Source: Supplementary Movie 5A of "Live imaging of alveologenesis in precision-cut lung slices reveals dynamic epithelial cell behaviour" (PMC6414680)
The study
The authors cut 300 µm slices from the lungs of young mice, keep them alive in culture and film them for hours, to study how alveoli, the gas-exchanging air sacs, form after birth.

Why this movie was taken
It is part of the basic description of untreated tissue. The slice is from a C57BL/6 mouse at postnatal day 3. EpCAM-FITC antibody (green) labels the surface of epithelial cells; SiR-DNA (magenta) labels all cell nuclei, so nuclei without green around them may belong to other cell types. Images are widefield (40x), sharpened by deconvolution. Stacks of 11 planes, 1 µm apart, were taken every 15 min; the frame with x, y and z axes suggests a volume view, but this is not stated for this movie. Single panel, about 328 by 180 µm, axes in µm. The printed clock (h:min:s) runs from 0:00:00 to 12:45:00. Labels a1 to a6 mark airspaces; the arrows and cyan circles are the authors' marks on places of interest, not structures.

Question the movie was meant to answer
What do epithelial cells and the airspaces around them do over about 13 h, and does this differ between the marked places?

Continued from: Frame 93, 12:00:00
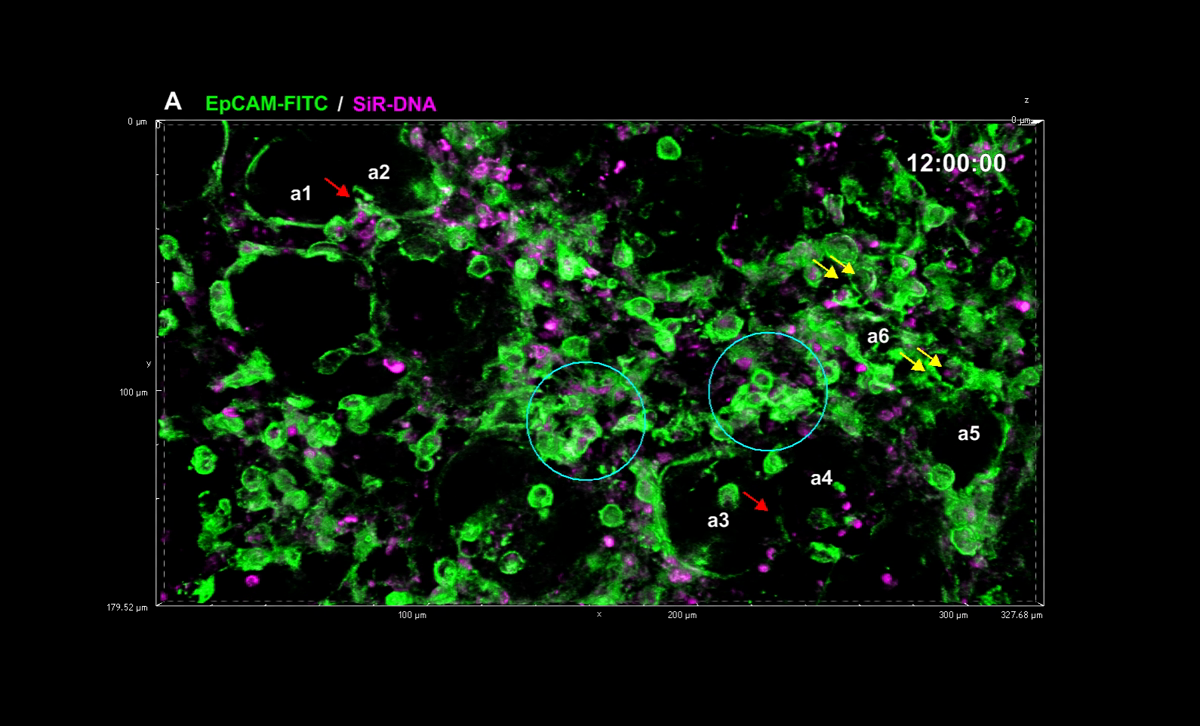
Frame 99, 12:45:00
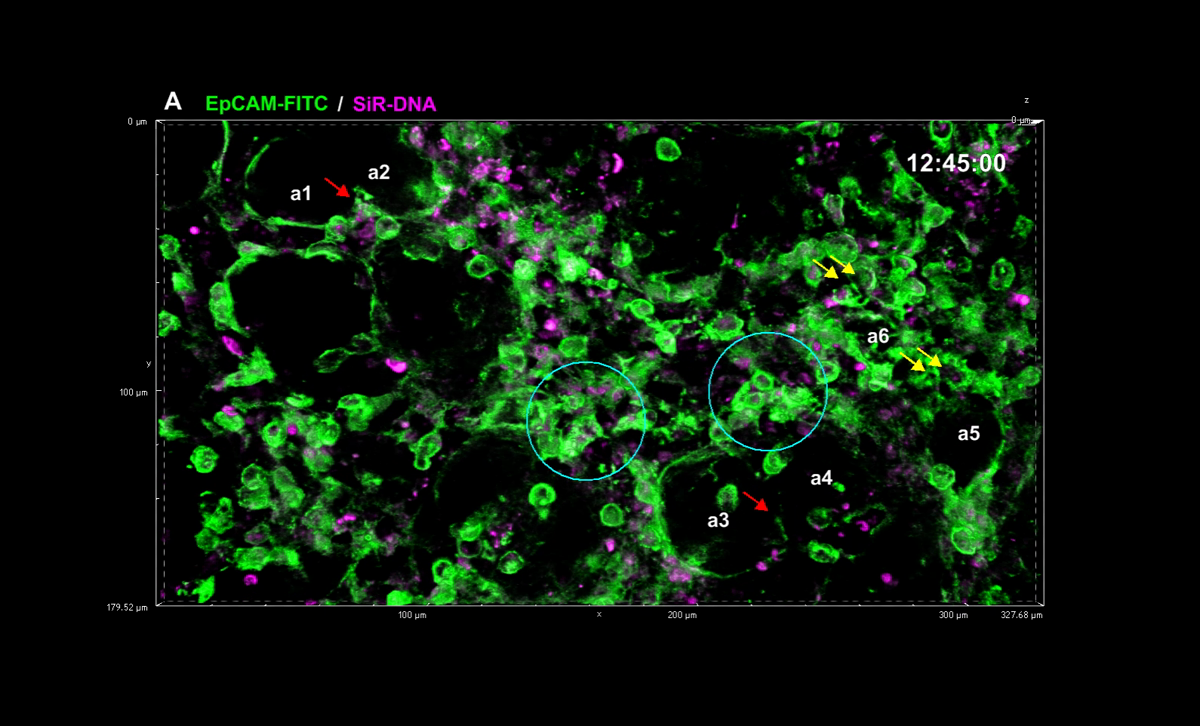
The epithelium ends the recording still partly open, with no new airspace clearly sealed off. The thick mass above the right of a5 stays in place with a ragged edge, while the boundary toward the lower arrows remains perforated and patchy, so a5 and a6 are only partly separated. The lining down the right wall of a5 persists, which makes spreading along an existing support more likely.

Both circles keep their clusters, although dark gaps remain between cells in the left one; these could be the beginnings of a lumen or simply unlabelled cells. Beside a4, the thin EpCAM-positive strand still runs from near the lower epithelial cell to just below the red arrow, with dotted fragments above it. It looks like a partial partition, but a3 and a4 remain connected in the imaged depth. The a1–a2 projection keeps its base and its thin tip.

Over nearly 13 h, then, epithelial cells changed shape and contacts far more than they travelled, around walls that largely kept their layout. In other postnatal day 3 slices, most tracked epithelial cells likewise moved less than 2 µm in 13 h, while about 12% moved 5–11 µm (PMC7658195). The movie cannot show whether the partial boundaries here become true septa.

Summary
In this newborn lung slice, epithelial cells reshape and remake contacts around airspace walls that mostly stay in place. At 0:00:00 most EpCAM-positive cells are compact and separate or loosely clustered, with a few stretched strands. By 2:00:00 epithelial processes from both sides form a lattice across the top of a5. It thickens into a band by 5:00:00, opens right of centre by 6:45:00, closes again by 8:30:00, and ends thick on its right but patchy on its left at 12:45:00. The lining on the right wall of a5 is nearly complete from 3:00:00, broken around 9:15:00 and continuous again at 12:00:00. Cells in both circles gather into clusters that last to the end. A thin strand grows between a3 and a4 from 1:45:00 to 3:15:00 and persists, and the a1–a2 projection lengthens slightly at its tip.

Actin-driven protrusion, actomyosin contraction and cadherin adhesion probably drive these changes, with matrix or an underlying wall guiding them, but none was labelled. Settling through the imaged depth or antibody penetration could explain part of the early gain in EpCAM signal.

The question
Partly answered. Epithelial cells extend, retract, cluster and separate over hours, and the marked places differ. The a5–a6 boundary is built, opened and rebuilt (2:00:00, 6:45:00, 8:30:00) without being sealed. Both circles show net clustering: EpCAM-positive area rises by about 40% in the left and to about 2.6 times its start in the right, while unmarked tissue ends close to where it began. The epithelium at the upper arrows joins, then partly separates. The a1–a2 projection keeps its base while its tip advances 2–3 µm. Beside a4, a strand about 11 µm long points to the red arrow from 3:15:00 onward; fragments above it nearly complete the line at 10:15:00, but a3 and a4 stay connected. The airspaces keep their general layout. The movie cannot establish new septa, because a shallow stack lacks mesenchymal, matrix and capillary labels; one later live-imaging study found no ingrowing septa and proposed epithelial outgrowth through mesenchymal rings instead (PMC11949025). One slice with chosen sites cannot show how general the differences are.

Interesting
First, the thin wall on the right of the space below a1 holds a compact EpCAM-positive cell at 2:00:00 that becomes a long, narrow lining by 10:15:00 and stays so. A rounded cell flattening toward a type 1 shape could cause this (low to moderate confidence). Type 1 and type 2 markers and deeper stacks would separate it from depth or staining effects.

Second, a rounded EpCAM-positive cell beside a3 stays within about 2 µm from 2:15:00 to 12:45:00 while wall epithelium reshapes; a different rounded cell, in a4, fades and partly returns. Its persistence is fairly certain; it may be attached above or below, or held in residual agarose filling. Deeper imaging with viability and matrix labels would tell.

Third, large DNA-stained bodies fall from about 110 to about 20 at a fixed threshold, while small ones first increase and then return to their starting number. This could mean stress or death, or dye loss, bleaching or depth change (low confidence in death), although bright nuclei still appear beside a5 late in the movie. The dye itself can cause DNA damage responses in cultured human cells (PMC5962532). Caspase reporters, lineage labels and unstained or unilluminated control slices would test it.

